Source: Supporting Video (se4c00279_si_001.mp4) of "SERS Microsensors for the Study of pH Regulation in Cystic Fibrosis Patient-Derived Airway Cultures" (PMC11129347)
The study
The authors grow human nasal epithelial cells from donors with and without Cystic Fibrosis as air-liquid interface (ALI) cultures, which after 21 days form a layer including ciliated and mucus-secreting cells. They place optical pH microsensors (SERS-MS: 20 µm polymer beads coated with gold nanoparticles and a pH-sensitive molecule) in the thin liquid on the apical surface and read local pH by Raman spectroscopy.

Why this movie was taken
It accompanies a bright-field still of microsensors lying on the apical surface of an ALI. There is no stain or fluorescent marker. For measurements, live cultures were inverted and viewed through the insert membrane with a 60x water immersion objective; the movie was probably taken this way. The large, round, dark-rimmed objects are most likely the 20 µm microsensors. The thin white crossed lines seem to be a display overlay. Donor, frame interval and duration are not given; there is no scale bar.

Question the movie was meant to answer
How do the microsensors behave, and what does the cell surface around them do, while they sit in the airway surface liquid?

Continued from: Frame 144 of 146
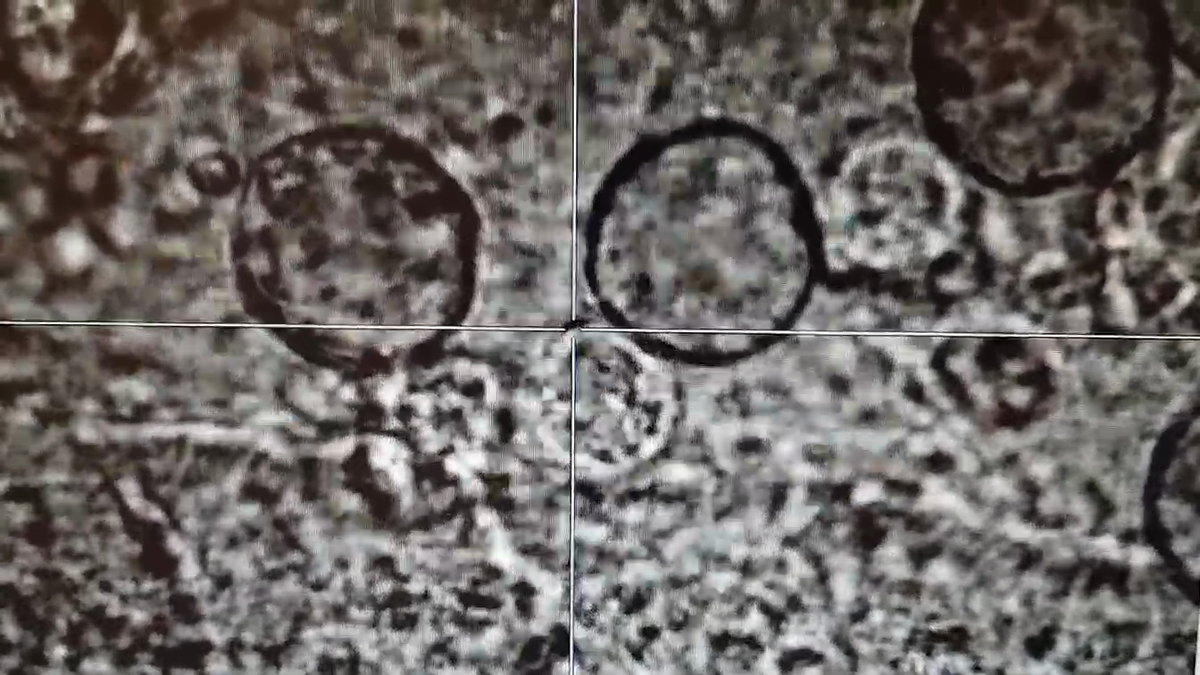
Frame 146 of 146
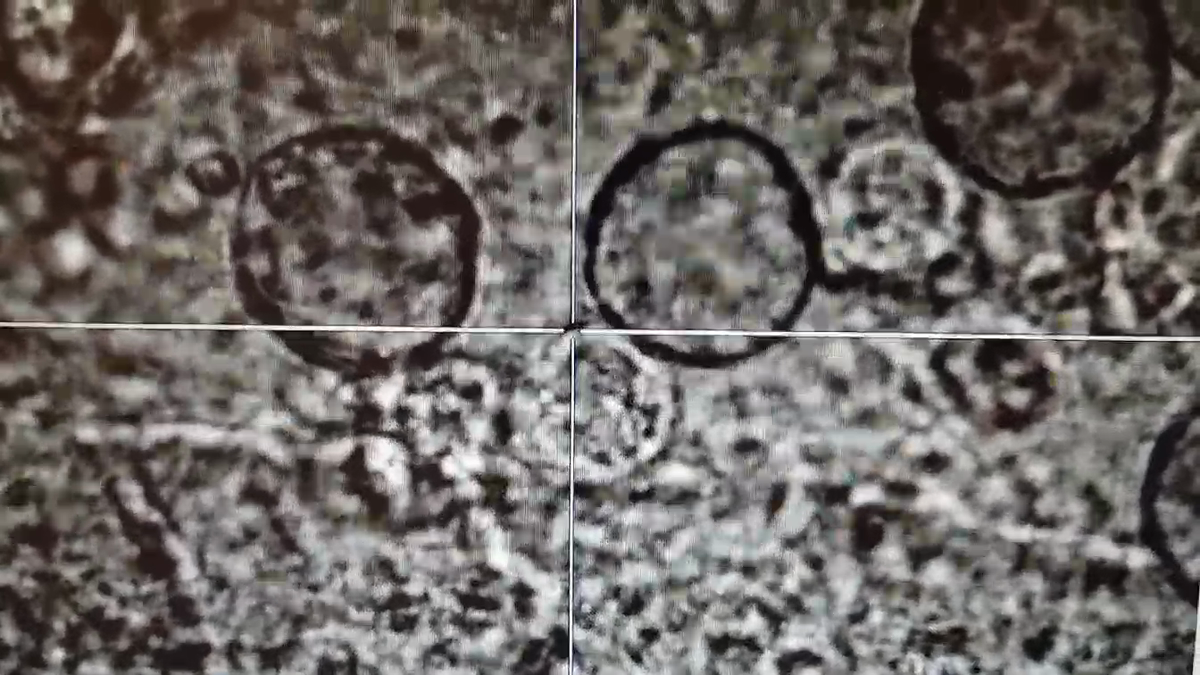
The surface film still holds the sensors as the movie ends. The beads, strand and granular bodies keep their spacing, so each bead has sampled one patch of airway liquid throughout, probably held by mucus or cell contact. Relative to one another the beads have not drifted by more than a few hundredths of a micrometre.

Beside the central granular body, dark bands lie where the pale streak was, and the bright-edged clump is swinging back from its last turn, so the beat is still running. Its fine detail cannot be followed over these two steps because the image remains softened by encoding. The pale line inside the granular body stays put, with its rim closed.

About ten cycles of roughly 14 frames have now been seen, with slightly different rhythms in different parts of the field. This is good evidence for live, beating cilia beside the sensors, although single cilia are never resolved. The movie shows no secretion and no net mucus clearance, and bright-field texture cannot report pH.

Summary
In airway epithelium, ciliated cells beat in a thin liquid whose salt and bicarbonate depend partly on CFTR, while secretory cells supply mucus that cilia can carry away. The sensors, beads about three times taller than a cilium, probably sit on ciliary tips or in mucus. From frame 1 to 146 the surface film held them: the beads, the dark strand on one bead and the granular bodies kept their arrangement, with no measurable drift.

A strip of surface beside the beads beats throughout. Next to the central granular body, a curved pale streak extends and gives way to dark bands about every 14 frames, for about ten cycles; it is extended near frames 24, 69, 96, 110, 124 and 138. A bright-edged clump swings by 0.4 to 0.7 µm in the same rhythm, and the granular body by about 0.3 µm. Other parts of the strip repeat about every 13 frames, so separate groups of cilia probably drive them. Screen striping and re-encoding, most clearly from frame 143, blur fine detail but do not produce this rhythm. Times are frame numbers because the interval is unknown.

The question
The movie answers most of it. The sensors stay in place: frames 1, 27, 54, 115 and 146 show the same arrangement. They are not perfectly still, but rock by about 0.06 to 0.18 µm with the beat, below what the eye can see, so each stays beside the same patch of surface. Holding by mucus, surface tension or cell contact is inferred.

The cell surface around them is active. Regular out-and-back motion with intermediate positions, confined to one strip and with different local rhythms, is best explained by live ciliary beating. Single cilia are not resolved, and structures return to the same place after each swing, so mucus is rocked but not visibly cleared. Secretion is not seen. Bright-field frames cannot report pH, and the donor is not identified, so no Cystic Fibrosis comparison is possible.

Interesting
First, the beads sit at the border of a beating strip yet only rock by a hundredth of their diameter or less. If the culture was inverted, gravity would pull them away from the cells, so mucus adhesion or surface tension probably holds them. Confidence is high for the holding, low for its cause. Tracking beads before and after washing or a mucolytic, in upright and inverted cultures, would test this.

Second, granular bodies about 9 to 12 µm across, judged against the beads, lie beside several sensors. The central one swings with the beat while another, beside the bead with the strand, barely moves, so they may rest on ciliated and quiet cells respectively. They could be bulging secretory cells, shed cells or mucus-bound debris, and might alter the local pH a bead reads. Viability, mucin and membrane stains, plus bead-free controls, would help.

Third, the beat rate is countable in frames but not in seconds. At an assumed 30 frames per second it would be about 2 Hz, at the low end of the 2 to 5 Hz reported for nasal cultures at room temperature and below the 5 to 17 Hz reported at 37 °C (PMC12193728). The sites by the granular body and the edge bead keep a lead of about three frames, which suggests local coordination. Direct camera recording at over 100 frames per second at a known temperature, with a ciliary dynein inhibitor and a fixed culture as controls, would give the true rate.

